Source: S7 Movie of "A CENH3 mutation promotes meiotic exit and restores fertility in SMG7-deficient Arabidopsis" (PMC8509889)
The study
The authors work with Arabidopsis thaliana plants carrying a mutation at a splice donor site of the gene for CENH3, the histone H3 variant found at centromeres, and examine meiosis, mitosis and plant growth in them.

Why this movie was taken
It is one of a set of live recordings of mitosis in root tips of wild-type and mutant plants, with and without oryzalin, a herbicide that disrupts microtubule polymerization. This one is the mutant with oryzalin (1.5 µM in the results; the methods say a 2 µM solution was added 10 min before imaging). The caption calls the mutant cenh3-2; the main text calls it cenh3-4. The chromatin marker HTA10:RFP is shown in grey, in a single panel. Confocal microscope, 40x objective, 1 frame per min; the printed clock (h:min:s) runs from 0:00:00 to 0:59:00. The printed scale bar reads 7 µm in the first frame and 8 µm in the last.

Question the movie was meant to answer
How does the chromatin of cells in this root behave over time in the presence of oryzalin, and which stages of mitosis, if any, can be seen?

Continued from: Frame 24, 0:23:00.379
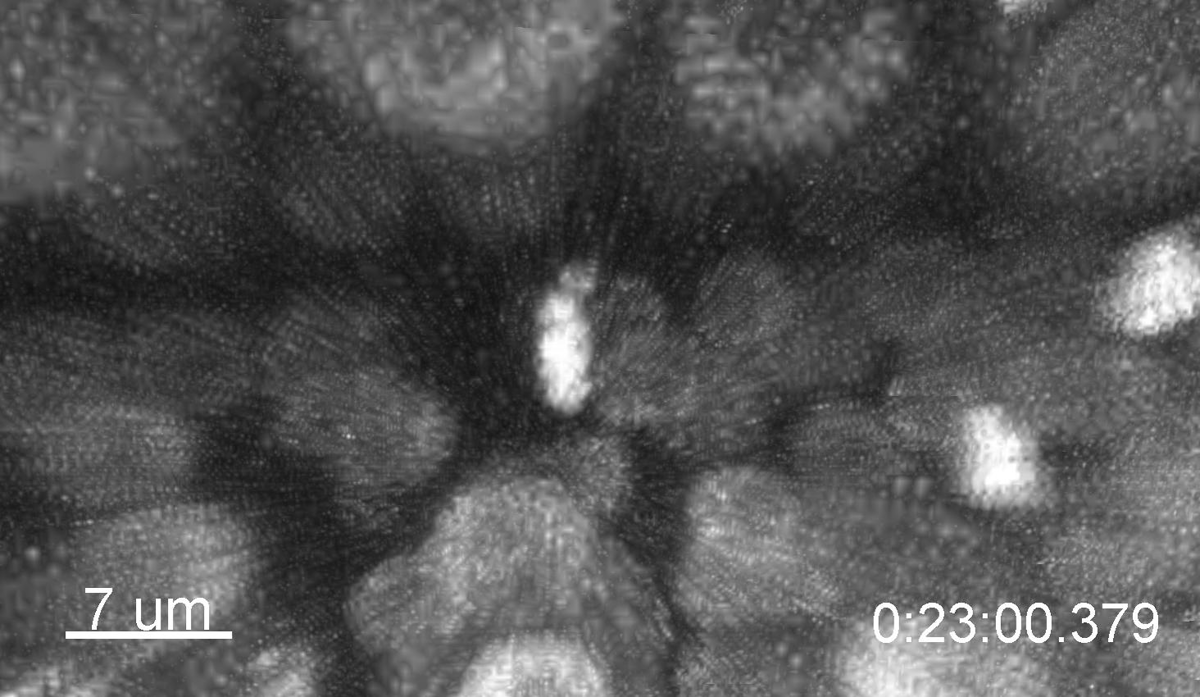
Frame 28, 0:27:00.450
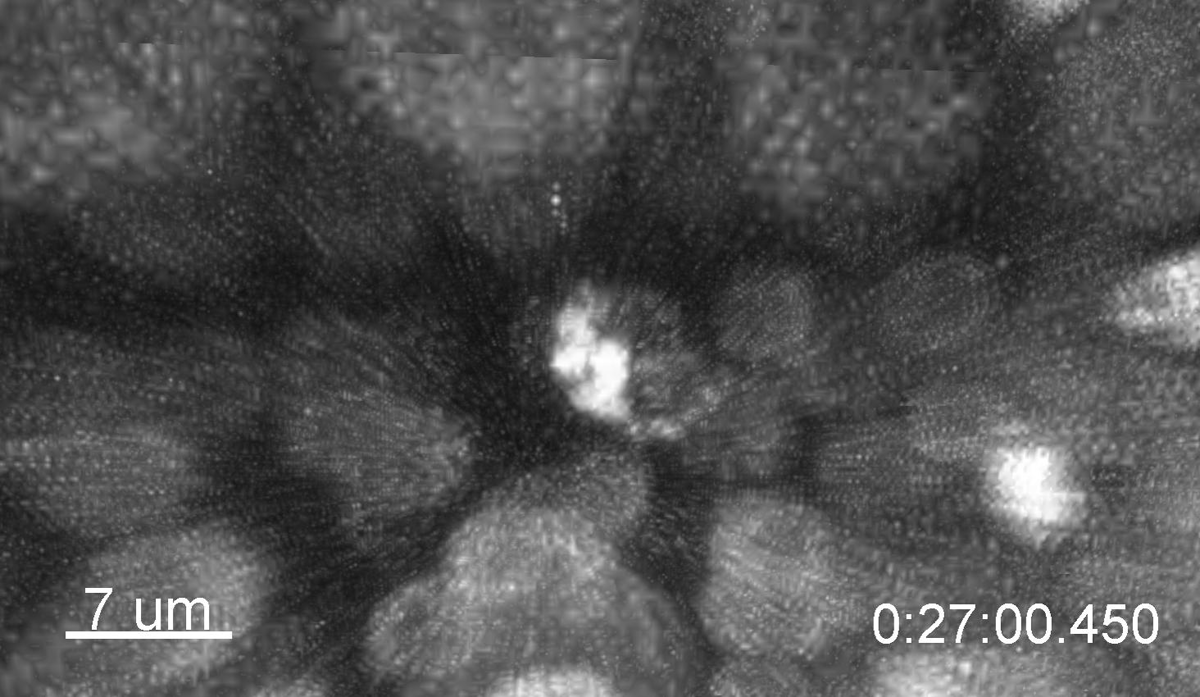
The central cell's metaphase plate holds until 26 min, then loses its bar shape within a minute, about 25 minutes after the inferred envelope breakdown. Its HTA10:RFP chromatin is now two unequal, offset lobes, about 3 µm across together, with a notch and a partial dark cleft between them but still joined.

This could be the start of anaphase, with sister chromatids beginning to part unevenly. It could equally be a plate breaking up as kinetochore pulls become unbalanced, since earlier distortions recovered. Two matching masses moving apart would support anaphase; a return to a bar would favour continued delay. Neighbouring nuclei have also shifted by about 1 µm and changed outline, so a new optical section may exaggerate the split.

The dim end of the plate persisted from 23 to 26 min, so it was not a fleeting outlier. A faint strand beyond the opposite end is probably the rim of an adjacent nucleus, though a stray chromosome is possible. The two bright masses remain undivided.

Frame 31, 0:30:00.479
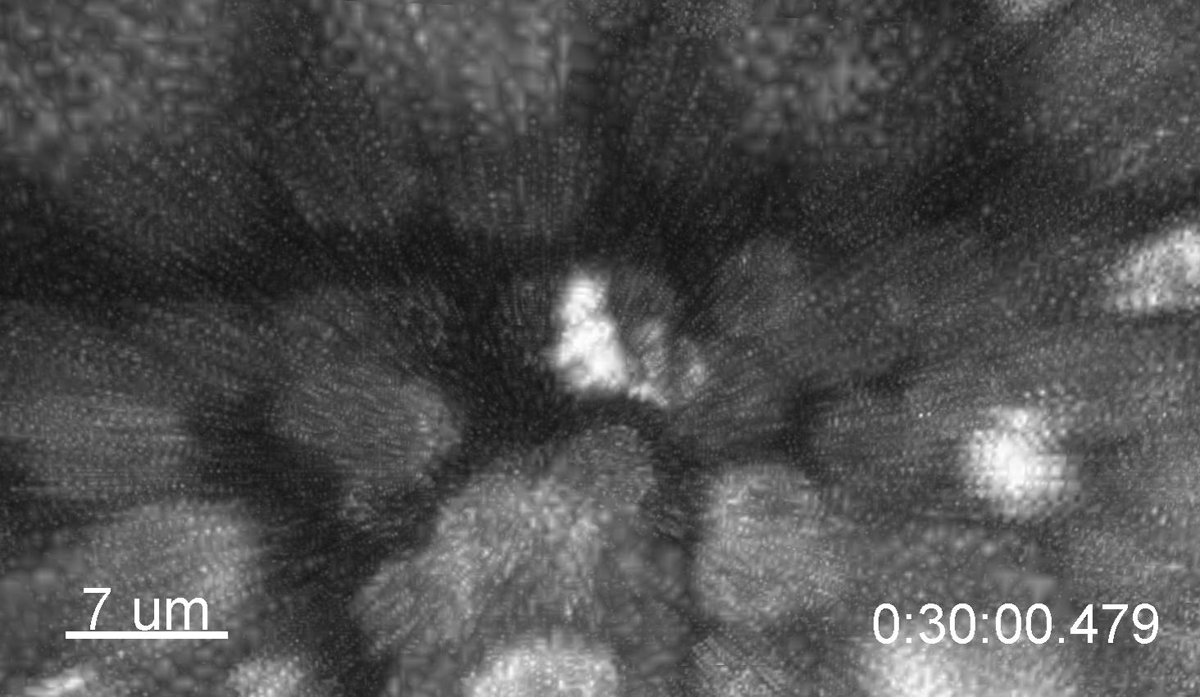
The central cell remains in a metaphase-like state, about 28 minutes after the inferred envelope breakdown. Its two offset lobes had rejoined into one oblique bar by 28 min, which makes the 27 min split unlikely to have been anaphase onset. Recovery is incomplete, though. By 29 to 30 min the HTA10:RFP chromatin is a wedge about 5 µm long, narrow at one end and nearly 3 µm wide at the other. Kinetochore pulls probably still hold the chromosomes together but no longer keep them evenly aligned. The persistent delay fits an unsatisfied checkpoint, with its cause unresolved.

Beside the plate's broad end, the faint strand noted earlier joins a patchy ring of chromatin about 4 µm across at 28 min, which becomes brighter clumps by 30 min. This supports its being an adjacent nucleus, possibly condensing in early prophase. A changed optical section or misplaced chromosomes from the dividing cell remain possible. The two bright masses still have not divided.

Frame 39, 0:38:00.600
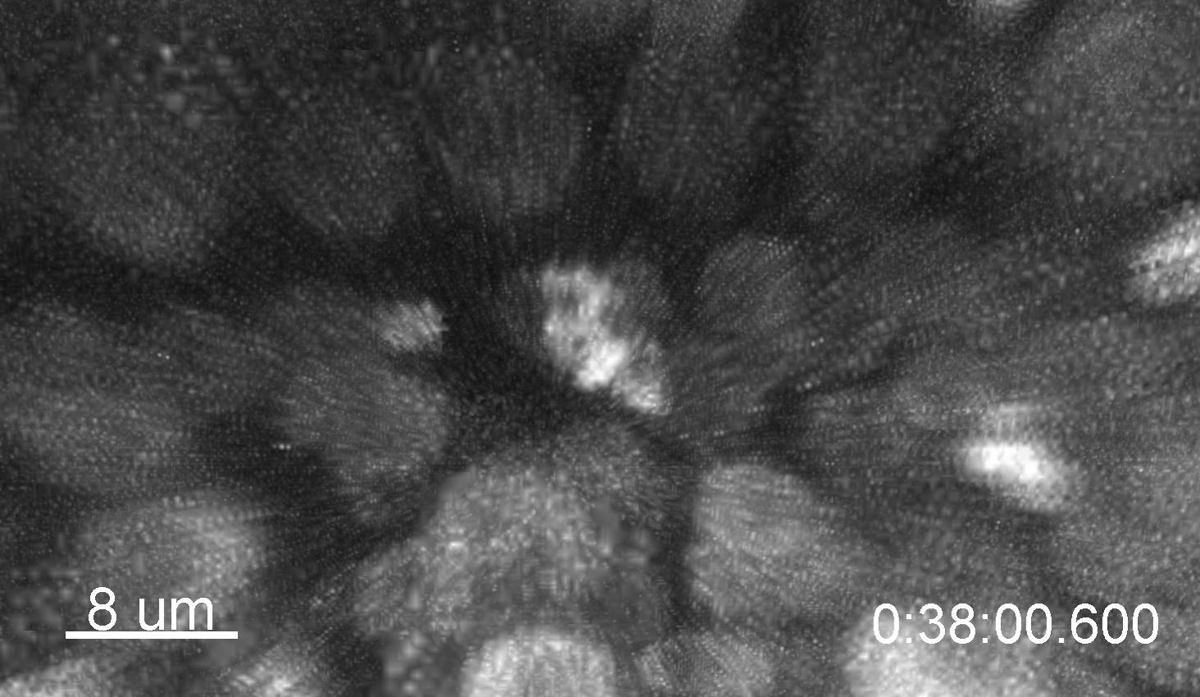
The central cell is losing the edge-on outline of its metaphase plate, about 36 minutes after the inferred envelope breakdown, without anaphase. By 35 min its HTA10:RFP chromatin bends, and by 37 to 38 min it is a loose, patchy cluster with one bright knot. The densest area shrinks by almost half between 33 and 38 min, yet the total signal here changes by only about a tenth, so chromatin has spread rather than vanished or clearly decondensed. Kinetochore pulls may be failing to keep the chromosomes gathered, or the plate may be turning toward a face-on view.

The adjacent nucleus is probably entering mitosis itself. Its ring with a dark interior has become bright clumps by 31 min, a hooked strand by 33 min, a small loop by 35 min and a compact knot by 37 to 38 min, resembling late prophase and prometaphase. The plate kept its own dense signal while these clumps brightened, so they are unlikely to have left it, though overlapping misaligned chromosomes cannot be excluded.

A separate patch, about 3 µm wide and 9 µm away, emerges gradually from 34 min. Nothing is seen travelling from the plate, so chromatin entering the imaged depth is likelier than a segregated daughter set. One very bright mass elongates without dividing.

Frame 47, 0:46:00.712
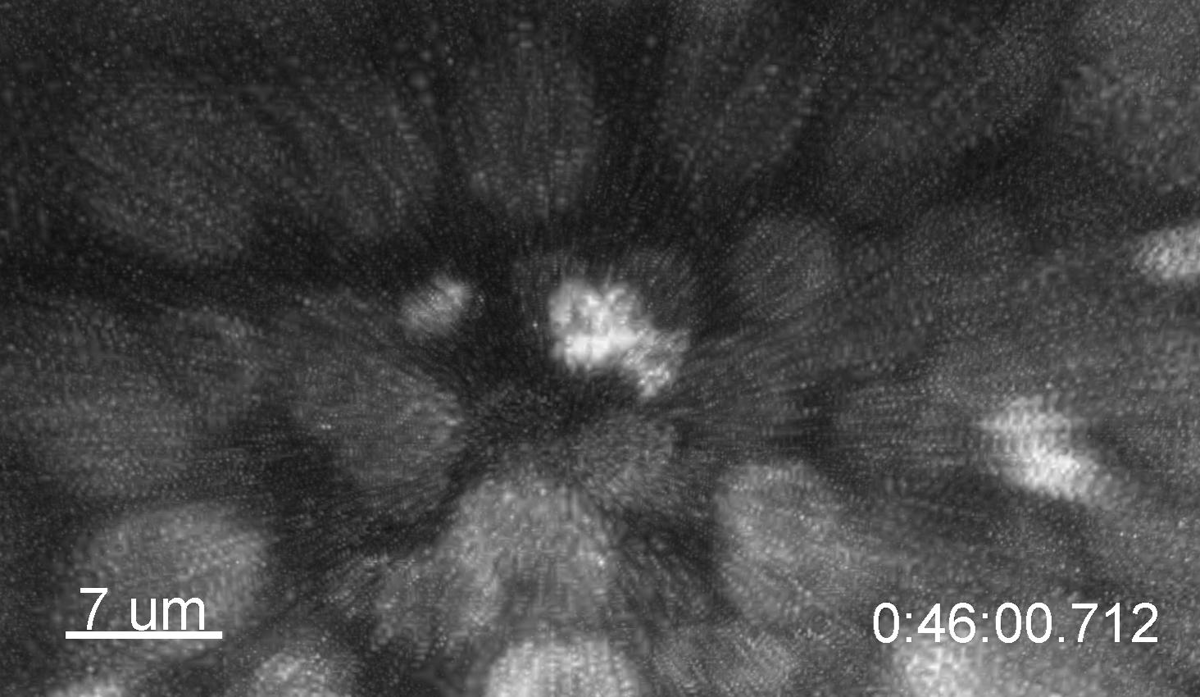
The central cell's chromosomes form a compact clump again but no edge-on plate, about 44 minutes after the inferred envelope breakdown and with no visible anaphase. At 39 min its HTA10:RFP chromatin loops around a darker gap. By 41 min the gap has closed, and by 46 min a granular mass about 4.5 µm across remains. The chromatin stays condensed, at much the same brightness relative to the surrounding tissue as at 38 min, so early decondensation is not supported.

Two readings fit. A failing spindle may be letting the chromosomes collapse together, or the plate may have turned nearly face-on, where a metaphase plate looks like a rounded disc with a thin centre. The stack's projection does not separate them.

A dimmer lobe of roughly 3 µm touches the mass. It continues the knot that condensed from the ring beside the plate, so it is more likely a neighbouring mitotic cell's chromosomes than stragglers from this one, though contact in projection leaves that open.

The separate patch persists about 7.5 µm away and becomes slightly brighter and tighter without filling out, as expected of condensed chromatin more than of an interphase nucleus. One very bright mass has become broader and patchier, still undivided.

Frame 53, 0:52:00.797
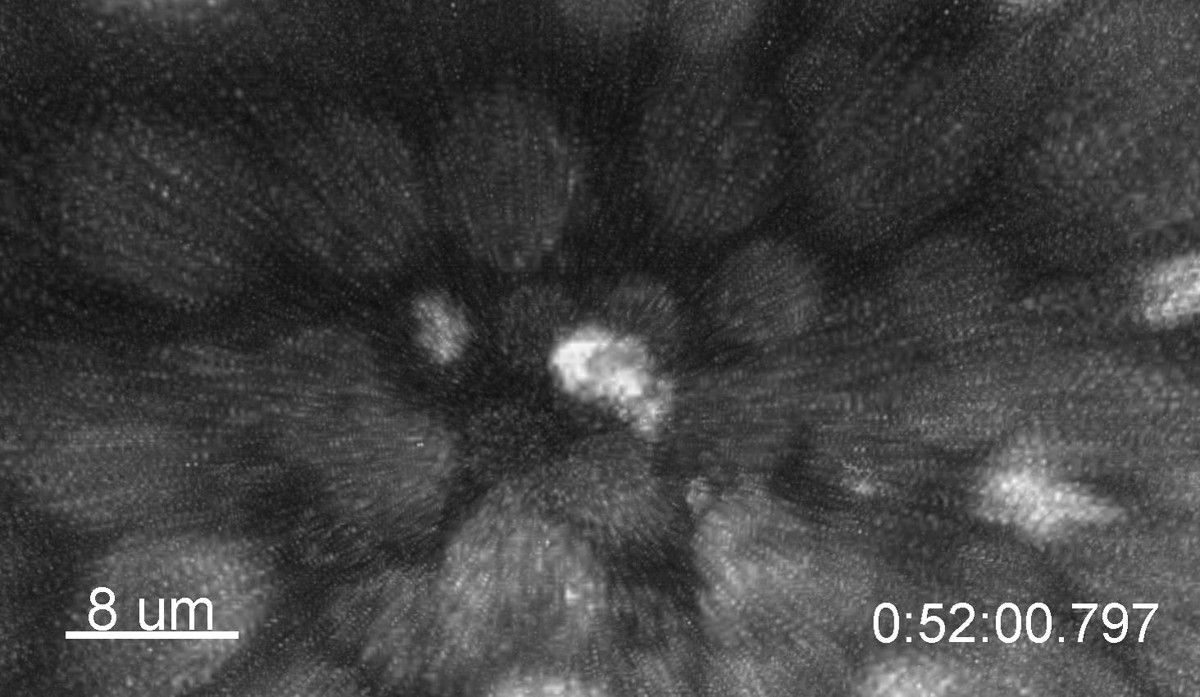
The central cell still holds condensed, unsegregated chromosomes, about 50 minutes after the inferred envelope breakdown. At 48 min its HTA10:RFP chromatin is a squarish frame around a darker centre, a form expected if the plate is seen nearly face-on, though chromosomes collapsed without a spindle could also leave a hollow. The dimmer lobe almost parts from it at 49 min and touches it again by 51 min. Because the lobe is smaller and probably belongs to the neighbouring cell, this was not anaphase. By 52 min the two together make a lopsided body about 7 µm long and 3.5 µm wide, brighter at one end, with a dim interior. The signal has not fallen to the level of the dim interphase nuclei around it, so a re-formed nucleus is not in evidence.

The separate patch stays 7 to 8 µm away, neither rejoining nor growing.

The larger bright mass looks like two parallel bars at 47 min, then merges again and becomes a patchy, tapered cluster. This could be condensed mitotic chromosomes in a second delayed cell, but the mass is blurred and changes with the optical section, so a dying cell or a strongly labelled nucleus is not excluded.

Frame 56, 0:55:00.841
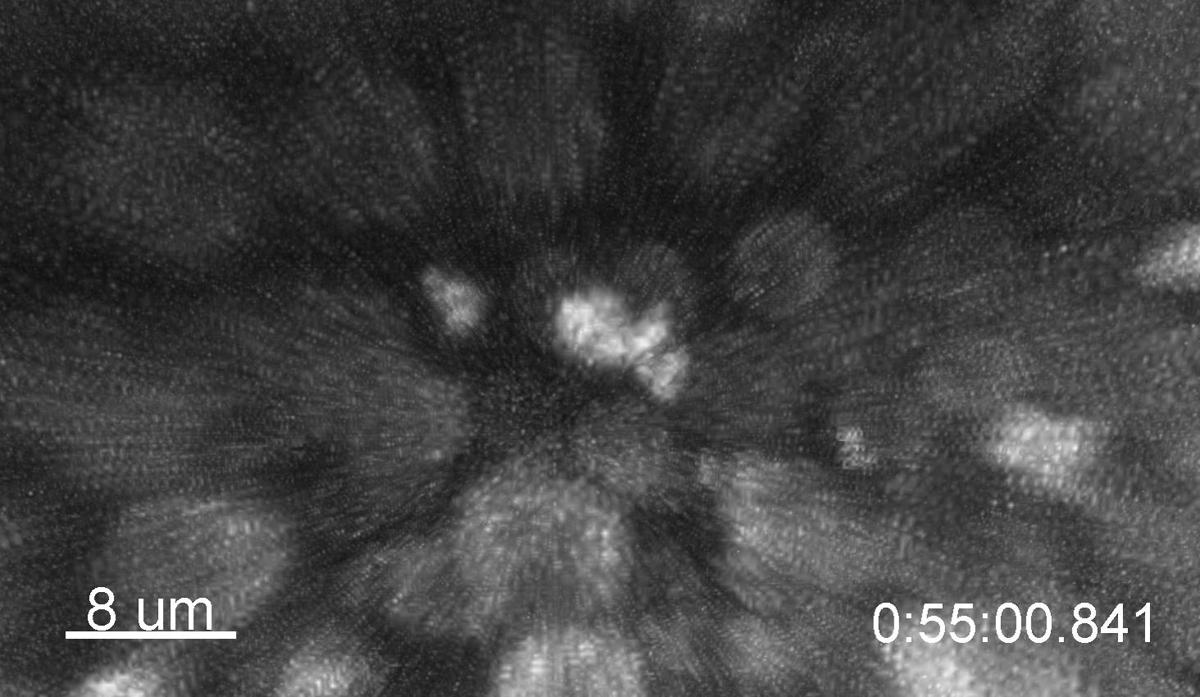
The central cell is still holding condensed, unsegregated chromosomes about 53 minutes after the inferred envelope breakdown, with neither anaphase nor a new nucleus in view. The lopsided body of 52 min did not last. By 53 min its HTA10:RFP chromatin is a lumpy chain around a small hollow; it closes up at 54 min and by 55 min opens into a broad mass, a short arm beyond a V-shaped notch, and the smaller lobe behind a thin dark cleft, together about 8 µm long. The unequal, shifting pieces do not behave like sister sets moving apart. They could be chromosome groups loosely held without a working bipolar spindle, or a plate turning in depth beside its neighbour's chromosomes.

The separate patch stays about 8 µm away. The larger bright mass has become a blunter block about 5 µm long, undivided. A speckled cluster under 2 µm across, faint from about 50 min, has brightened between the two cells; it could be stray chromatin, but surrounding nuclei also shift, so a new optical section may simply expose it.

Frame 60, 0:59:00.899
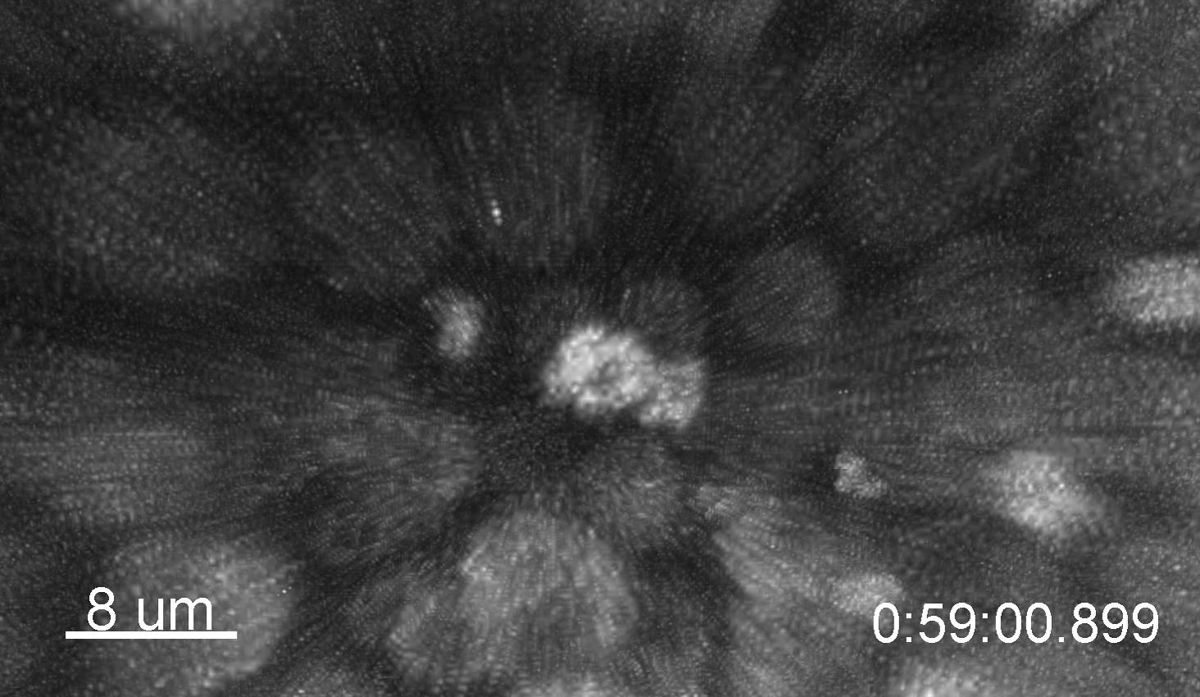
The central cell ends the recording still without anaphase, about 57 minutes after the inferred envelope breakdown. Its HTA10:RFP chromatin is a bent chain at 56 min and an oblique bar at 57 min, then rounds up into a granular disc about 5 µm across with a dark centre by 59 min. So rapid a change from bar to ring suggests a plate or chromosome ring turning from edge-on toward face-on. Its area grows while its mean signal falls only about a tenth, and it stays much brighter than the surrounding tissue. Early decondensation into one undivided nucleus is therefore possible but not shown. The dimmer lobe, nearly 3 µm wide, still touches the mass and probably belongs to the neighbouring cell.

The separate patch stays about 7 µm away and the larger bright mass remains undivided. The small speckled cluster persists, so it was not flicker, though its origin is unknown.

Overall, this cell passed through prophase, prometaphase and a long, unstable metaphase, then lost its edge-on plate without visible segregation. Companion cells reached anaphase in about 11 minutes (wild type), 14 (wild type with oryzalin) and 16 (mutant without it). Failure after 57 minutes therefore points to the combination of reduced CENH3 and weakened microtubules, although one cell per condition cannot establish it.

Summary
Mitosis depends on condensed chromosomes attaching to spindle microtubules through kinetochores built on CENH3 nucleosomes, with the checkpoint delaying anaphase until attachment is complete. HTA10:RFP shows only the chromatin of this process. The central cell was in probable early prophase at 0 min and late prophase at 1 min, and its envelope probably broke down by 2 min. It gathered its chromosomes, drew in a late clump by 7 min and formed a compact plate by 8 min, so some microtubule pulling probably survived oryzalin. The plate then repeatedly loosened and recovered, with a tail at 19 min and an apparent split at 27 min that closed by 28 min. From about 34 min its edge-on bar gave way to loose clusters and rounded, dark-centred masses, which could be scattered chromosomes or a plate turned toward a face-on view. No anaphase followed in 57 minutes. An adjacent nucleus probably entered mitosis too: its chromatin formed a ring at 28 min, clumps by 31 min and a compact knot by 37 to 38 min, which stayed beside the central mass as a dimmer lobe. Most other nuclei stayed in interphase.

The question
The movie answers this largely. One cell clearly shows prophase (0 to 1 min), prometaphase (2 to 7 min) and metaphase (from 8 min; clear at 10 min). Its plate distorts (19 min), loses its bar outline (38 min) and ends as a granular disc (59 min). I saw no convincing anaphase, telophase or new cell wall, although the wall is unlabelled. Single cells in the companion recordings reach anaphase about 11 minutes after breakdown in untreated wild type, 14 in wild type with oryzalin and 16 in the untreated mutant. Failure after 57 minutes is thus far beyond either oryzalin or the mutation alone, which suggests the two combine; more cells are needed. Two other bright masses stay compact and undivided, but their stage is uncertain. Exit into one undivided nucleus is unproven.

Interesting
1. Alignment succeeds, but anaphase never follows. Kinetochores with little CENH3 may attach too weakly when microtubules are scarce, so the checkpoint stays on; Arabidopsis checkpoint proteins do gather at unattached kinetochores after microtubule loss in tobacco cells (PMC2728542). The later loss of the bar may be real dispersal or a turning plate. I am confident of the delay, less so of its cause. Tubulin, CENH3 and checkpoint markers, with oryzalin washout, would test this.

2. A chromatin patch appears from 34 min, 7 to 9 µm from the central cell's chromosomes. It becomes tighter and brighter than most interphase nuclei and never rejoins; a smaller cluster near the larger bright mass is faint by 50 min and clear by 55 min. Either could be lost chromosomes heading for micronuclei and aneuploidy, or another cell's chromatin entering the imaged depth. My confidence is low. Whole-cell z-stacks with membrane and centromere markers would tell.

3. The two bright masses never divide. They dim by 59 min, but the surrounding tissue dims too and their contrast changes little, so bleaching explains most of it. Similar compact, saturated bodies occur in the companion recordings, including without oryzalin, so they may be strongly labelled or dying nuclei rather than arrested cells. My confidence is low. A cyclin B reporter and a viability dye would test this.

